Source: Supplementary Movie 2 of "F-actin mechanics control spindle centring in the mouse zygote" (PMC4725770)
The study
The authors fertilise mouse eggs (OF1 females) in vitro and film the one-cell embryos live to ask how the maternal and paternal DNA, and later the mitotic spindle, are positioned in the cell. At this stage the two sets of DNA are in two separate nuclei, called pronuclei.

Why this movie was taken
It is part of the basic description of untreated embryos at the Pronucleus stage, during pronuclei migration and before mitosis. A control embryo, injected with cRNA, expresses GFP-UtrCH, a probe that binds F-actin. It is shown in inverted grey: black means more probe signal. There is one panel, a single Z-plane, imaged live (spinning disk microscopy at 37 °C, according to the methods). One image every 564 ms; no clock is printed. The file has 800 frames but only about 400 distinct ones, so images appear to be repeated; total real duration is not stated. Scale bar 10 µm.

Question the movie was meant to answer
How is F-actin distributed in the embryo at this stage, and does it change or move over time, and if so how?

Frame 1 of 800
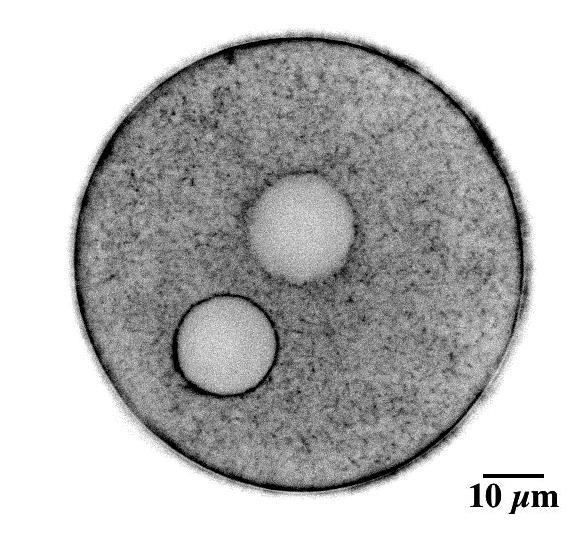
This is a fertilised mouse egg, about 75 µm across, that must bring two pronuclei from near the cortex to the centre before they enter mitosis. It lacks centrosomes at this stage, so sperm asters cannot guide them as in many animals. Other work implicates F-actin together with microtubules and dynein. In mouse oocytes, formin-2 and Spire nucleate a vesicle-linked cytoplasmic mesh, with myosin V driving its motion, and the zygote probably reuses parts of that machinery. Fast sampling of GFP-UtrCH will test whether its actin is a static scaffold or a restless network.

The embryo is in interphase with both pronuclei intact: each is a round compartment about 17 µm wide with much less probe than the cytoplasm. One lies near the cell centre and the other closer to the cortex, so migration appears incomplete; similar sizes leave their parental identity open. F-actin forms a thin cortex, unevenly thick around the cell, and a mesh of specks and short strands throughout the cytoplasm, somewhat denser around the central pronucleus. The outer pronucleus has a sharp F-actin rim, whereas the central one has only a diffuse border. This may reflect a real difference in perinuclear actin, or a plane that cuts the two at different heights. A single frame cannot show movement.

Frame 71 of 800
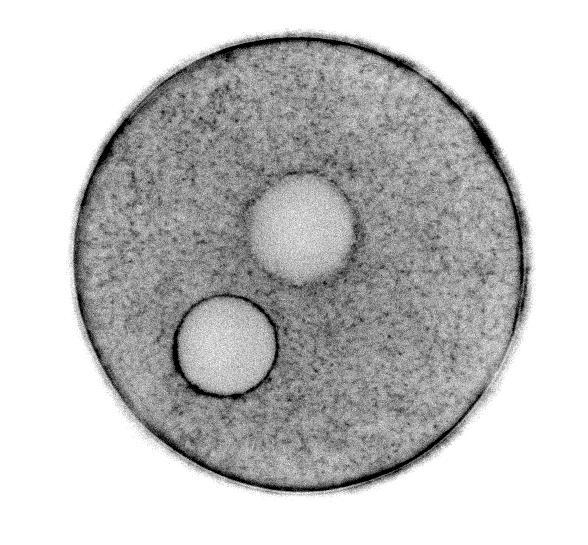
The cytoplasmic F-actin is restless, but it remodels gradually, while the larger architecture holds still. Over this interval (about 20 s if each image is shown twice, 40 s if not), the specks and short strands jitter in place: about 95% of the distinct specks are still within half a micrometre of their position after 3 s, and roughly four in five after 20 s (doubled-image times). The mesh shows no common drift. It therefore behaves as a loosely held network that slowly renews itself, not as a crowd of freely travelling particles. The elements that do vanish may disassemble, ride away on myosin-driven vesicles as in oocytes, or slip out of this single plane; the probe cannot separate the three.

The cortex keeps its thick and thin stretches, and only a small inward actin spur at one edge shrinks. The outer pronucleus retains its sharp rim and the central one its diffuse border, so that difference is stable, though its cause remains open. Neither pronucleus moves measurably, as expected for a migration known to take hours: local agitation has not produced visible net transport here.

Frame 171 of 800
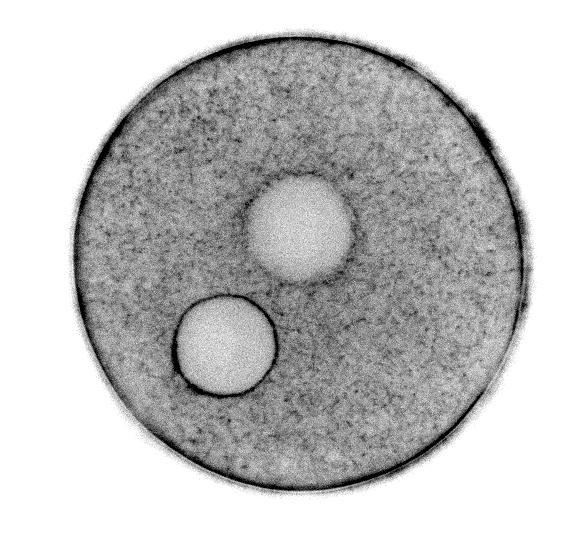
The F-actin mesh behaves like a network in slow turnover: its elements are replaced over tens of seconds while its regional organisation persists. A patch of coarser specks lies in the cytoplasm beneath the cortex on the central pronucleus's side of the cell, near the place where the spur stood. It stays in place through this interval (roughly 28 s if images are doubled, 56 s if not), and about two thirds of its specks are still recognisable at the end. Coherent streaming would have carried the patch away, so motion here is local and undirected. The patch might mark clustered actin-bearing vesicles or local nucleation, which this probe cannot tell apart.

The cortex is less static than the mesh's layout. The spur flattens into it and disappears, its thickest stretch loses about a quarter of its signal relative to the cytoplasm, and the stretch over the coarse patch gains about as much. Beside the thinning stretch a faint swelling begins on the cortex's inner face. Cortical actin may be redistributing, though a slight tilt or focal shift could mimic part of this. The outer pronucleus keeps its rim, and neither pronucleus moves by more than about a tenth of a micrometre within the cell.

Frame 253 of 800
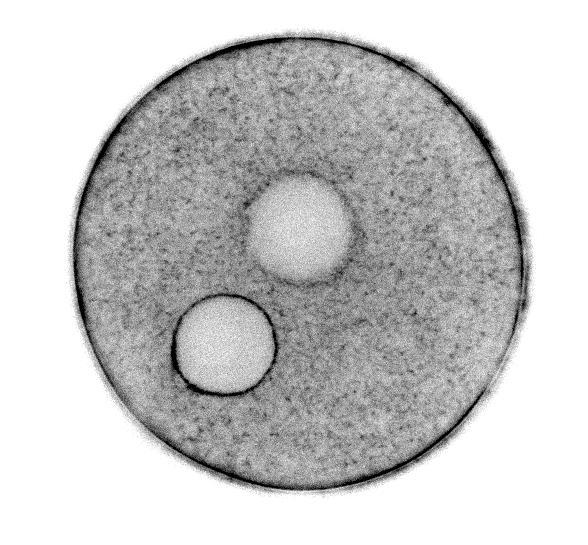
The coarse-speck patch loses its distinctness while the F-actin mesh elsewhere keeps remodelling slowly in place. Over about 23 s if images are doubled (46 s if not), the patch's specks fade relative to the specks around them, from roughly a quarter above the usual contrast to only slightly above it, although that region still holds somewhat more probe than its neighbours. A general loss of signal would not single it out, so its coarse actin bodies are probably dispersing, disassembling or leaving the plane. Elsewhere turnover runs the other way: a compact speck in the cytoplasm away from both pronuclei strengthens and holds its place.

Most specks along the central pronucleus's border also keep their positions, so its diffuse halo contains actin held there for at least tens of seconds. The outer pronucleus keeps its continuous rim, with thicker stretches on its cortex-facing side; signal this dense could hide rapid filament exchange.

Neither pronucleus makes a clear directed move. Slow-phase speeds in mouse zygotes, about 0.01 to 0.04 µm per minute (PMC7864974), would give less than 0.05 µm here, so this stillness cannot rule out slow centring.

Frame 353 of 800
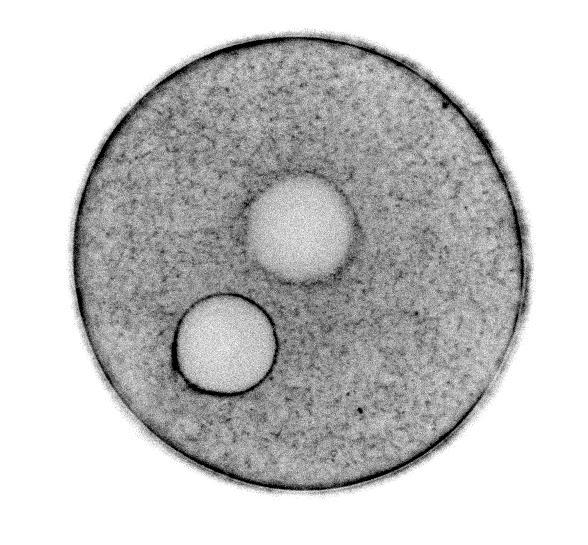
The embryo now builds, or brings into view, a compact F-actin body within its slowly remodelling mesh. A probe-rich focus about 1 µm long emerges in the cytoplasm on the outer pronucleus's half of the cell, about 11 µm beneath the cortex. It gathers its signal where it first appears over roughly 10 s if images are doubled (20 s if not), with no visible track leading in, then stays within about 0.2 µm for the rest of the interval. Its size resembles the actin-positive vesicles of mouse oocytes, about 1 µm across on average (PMC7054987). It could be such a vesicle rising into the plane, or a site of local assembly. Its small jitter matches that of the specks around it, so the mesh probably confines it as it confines them.

The swelling on the inner face of the cortex condenses over the same period into a second compact focus, which also persists. Because it strengthens in place over tens of seconds, local accumulation of actin is plausible there.

A cluster of specks at the central pronucleus's border also persists, as expected if some of this actin is anchored. Neither pronucleus shows clear migration, and the outer rim remains continuous.

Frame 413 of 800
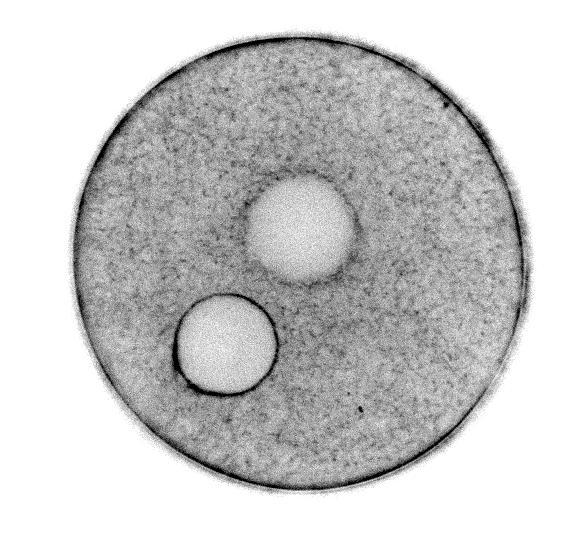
The F-actin mesh continues its slow remodelling, with elements that last for different lengths of time. Between the central pronucleus and the nearby cortex, most specks and short strands keep their places from one sample to the next, about 3 s apart if images are doubled (6 s if not). A minority fade or lose their match. A short row of specks holds through several samples before part of it fades. Across the cell, roughly 85% of the distinct specks last this whole interval, so the mesh is renewed piecemeal. Longer-lived rows could be crosslinked bundles or actin on slow-moving vesicles, while the brief elements may disassemble or leave the plane.

The cytoplasmic focus stays within a few tenths of a micrometre over these 17 s (34 s if not doubled), and the cortical focus also persists. They stand out from the mesh by their strength rather than by lower mobility, which fits bodies confined by the same network. Specks still line the central pronucleus, the outer one keeps its rim, and neither visibly migrates.

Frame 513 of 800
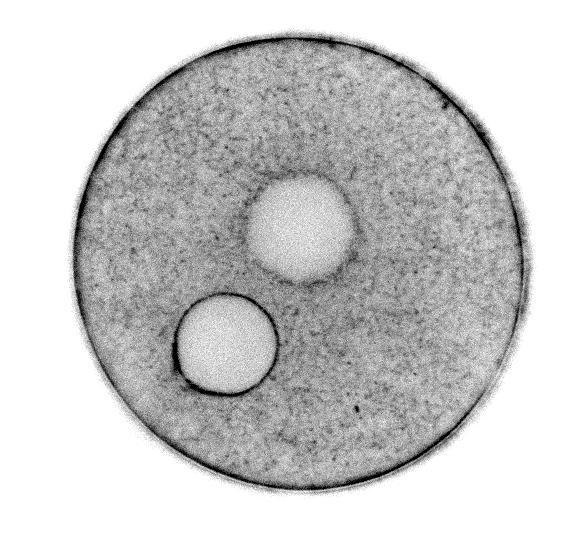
The F-actin mesh keeps turning over, and one of its long-lived bodies proves slightly mobile. Over this interval (about 28 s if images are doubled, 56 s if not), the cytoplasmic focus holds nearly still at first, wanders a few tenths of a micrometre toward the central pronucleus, then shifts toward the outer pronucleus's side, for a net step of about half a micrometre, while the pronuclei and cortex stay put. Anchoring therefore becomes less likely; slow motion in a crowded, yielding mesh fits better. Its net speed is far below that of a freely walking myosin V, so it is probably jostled or intermittently tethered, but one small step cannot establish directed transport.

The cortical focus remains in place at about the same strength. Along the central pronucleus's border several specks, including some on the cortex-facing side, hold their positions through the interval and a few strengthen, so this actin is probably attached to the pronuclear surface for tens of seconds or more. The outer pronucleus keeps its rim, and neither pronucleus visibly migrates.

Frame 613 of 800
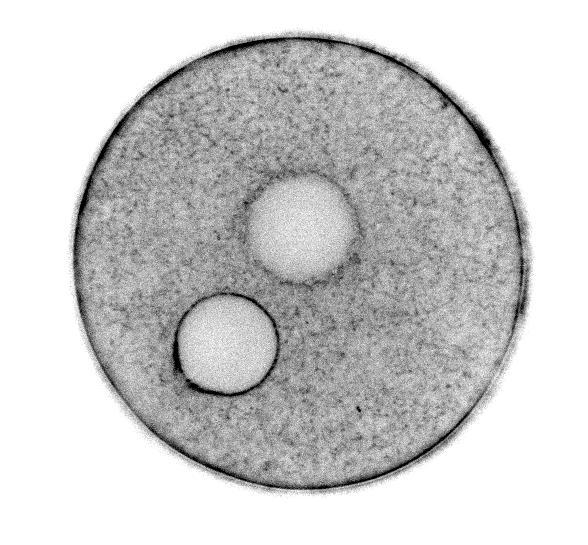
The F-actin mesh keeps renewing its fine elements piecemeal while larger bodies barely travel. Over this interval (about 28 s if images are doubled, 56 s if not), the cytoplasmic focus wobbles within a few tenths of a micrometre and does not continue its earlier creep. That favours jostling in a confining mesh over sustained motor transport. Its signal falls only about as much as the cytoplasm's, which bleaching could explain.

A fainter speck between it and the central pronucleus holds its place for several samples, then becomes hard to distinguish, again suggesting a range of lifetimes in the mesh. A coarser speck meanwhile strengthens just beneath the cortex on the outer pronucleus's side, another place where actin gathers or enters the plane. The cortical focus weakens by about a tenth relative to the cytoplasm, so its actin may be starting to disperse. On the flank of the central pronucleus a cluster of specks condenses, peaks and then weakens, while other border specks stay throughout: perinuclear actin, too, comes and goes piece by piece.

The outer pronucleus keeps its uneven rim, and neither pronucleus visibly migrates.

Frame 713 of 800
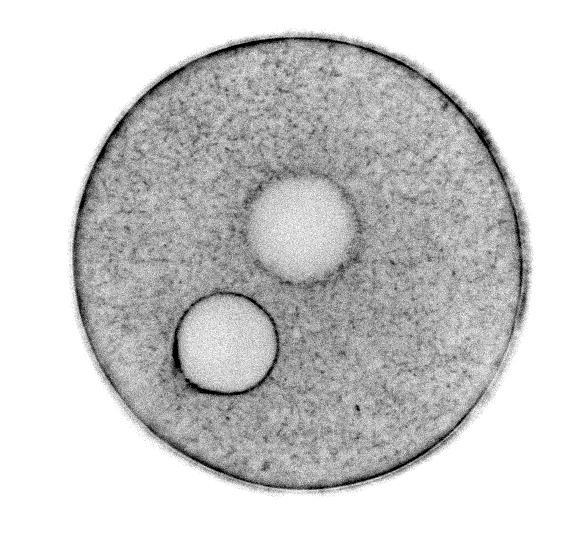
The F-actin mesh continues its slow local remodelling, and actin at the pronuclear surface is among its longer-lived parts. Over this interval (about 28 s if images are doubled, 56 s if not), a small accumulation on the central pronucleus's border facing the nearby cortex stays in place to the end, and one on its flank strengthens. Perinuclear actin here is therefore probably held for at least tens of seconds, as attachment to the envelope or to something fixed beside it would allow.

The cytoplasmic focus persists within about a quarter of a micrometre, still as expected for a body confined by the mesh. The coarser speck beneath the cortex, on the outer pronucleus's side, also remains throughout. The region of the former coarse patch still holds slightly more probe than its neighbours, but its specks no longer stand out from the rest of the mesh. The cortical focus has not clearly dispersed further, which weakens my suggestion of ongoing loss.

Some cortical stretches look fainter, but bleaching or focus could explain that. The outer pronucleus keeps its rim, and neither pronucleus visibly migrates.

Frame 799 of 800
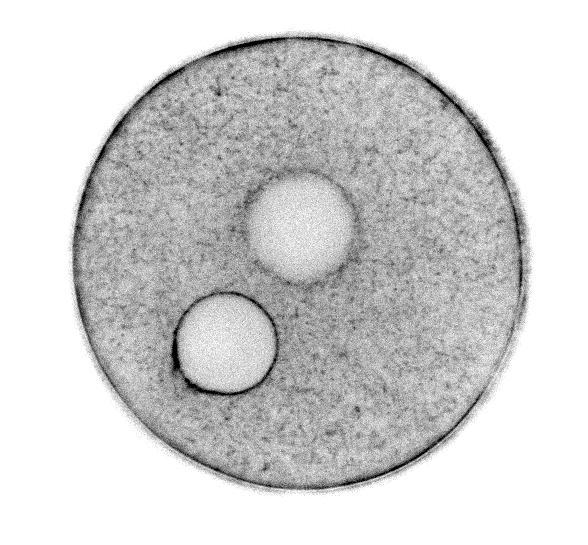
The mesh can still form or bring into view new concentrations of F-actin while older ones weaken. Over this interval (about 24 s if images are doubled, 48 s if not), a compact cluster with short strands attached rises within about 7 s (14 s if not doubled) some 6 µm beneath the cortex, on the central pronucleus's side of the cell, within the region of the former coarse patch. It gathers about 1.5 µm from a speck that was already there, then stays nearly in place to the end. Its quick rise in place suggests local assembly, but a vesicle-linked cluster arriving from another plane would look the same. The long-lived cytoplasmic focus holds its position but ends fainter, by more than the cytoplasm around it, so it is probably losing actin or slipping out of the plane. The coarser speck beneath the cortex and the cortical focus both persist.

Specks still line the central pronucleus, and the outer rim stays sharp. Neither pronucleus clearly migrates: over the whole movie (roughly 4 or 8 min) the outer one ends only about 0.2 µm nearer the cell centre, which slow centring or a small shape or focal change could give. F-actin thus forms a locally dynamic mesh within a largely stable cortical and perinuclear architecture; whether it helps centre the pronuclei would need longer imaging and perturbation.

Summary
This mouse zygote keeps a fine F-actin mesh that remodels over tens of seconds within an architecture largely stable over minutes. GFP-UtrCH marks an uneven cortex, specks and short strands throughout the cytoplasm, and actin around both pronuclei. The movie lasts about 3.8 min if images are doubled, or 7.5 min if not; times below assume doubling.

Specks jitter locally without a common drift: about 95% are found in place after 3 s, three quarters after 28 s and half after about a minute. A patch of coarse specks beneath one stretch of cortex fades into the mesh by about 75 s. A cortical spur disappears and the thickest cortical stretch thins over the first minute. At about 70 to 80 s a compact cytoplasmic focus appears and a cortical swelling condenses into another. The first shifts only about half a micrometre and ends fainter at 225 s; the second weakens slightly. A new subcortical cluster rises within about 7 s near the end.

The outer pronucleus keeps a sharp rim and the central one a diffuse, speckled border. Neither migrates clearly. In mouse oocytes, formin-2, Spire and myosin V drive a comparable mesh. In mouse zygotes, other work ties early, peripheral pronuclear movement to Spire and formin-2, and the slower central phase to microtubules and dynein with actin still needed (PMC7864974). This movie tests neither.

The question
The movie answers partly. It clearly shows, in one plane, F-actin at the cortex, throughout the cytoplasm and around the pronuclei, with much less signal inside them (frames 1, 171 and 799). It also shows that cytoplasmic F-actin is dynamic, but gradually so: between frames 1 and 71 most specks jitter by one or two tenths of a micrometre and about a fifth are lost, and later intervals behave alike, without coherent streaming. Some bodies last much longer: the focus that emerges shortly after frame 253 remains at frame 799, and specks on the central pronucleus's border last from tens of seconds to about two minutes. New concentrations form or enter the plane within seconds (frames 253 to 273 and 737 to 759). Whether motion, polymer turnover or passage through the plane dominates remains unresolved. Overall cytoplasmic signal declines, but the pronuclear interiors fade too, so bleaching probably explains it. The outer pronucleus ends about 0.2 µm nearer the cell centre, too little to call migration. Any role of actin in it is untested.

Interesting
1. The outer pronucleus has a sharp rim, thickest in two stretches flanking the point nearest the cortex, whereas the central one does not. This could reflect parental identity, migration stage or cortical proximity. I am confident of the pattern but not of its cause; the plane may cut the two differently. Z-stacks with a nuclear-envelope marker and a paternal chromatin label would help.

2. The cytoplasmic focus outlasts most specks around it, remaining visible for about two and a half minutes, yet jitters much as they do. It may be an actin-coated vesicle confined by the mesh. Persistence is clear, identity a guess. Rab11a vesicles become scarce late in pronuclear migration (PMC7864974), so imaging with Rab11a or membrane markers, tracking in 3D, and inhibiting myosin V would test this.

3. The coarse-speck patch fades beneath one cortical stretch, the spur near it is lost, and a compact cluster later rises in the same region. This cytoplasm may be a recurrent site of actin assembly or of vesicle clustering. I am moderately sure of the sequence, but not that the events are linked. Photobleaching recovery there and elsewhere, with tagged formin-2 or Spire, could distinguish local assembly from vesicle clustering.

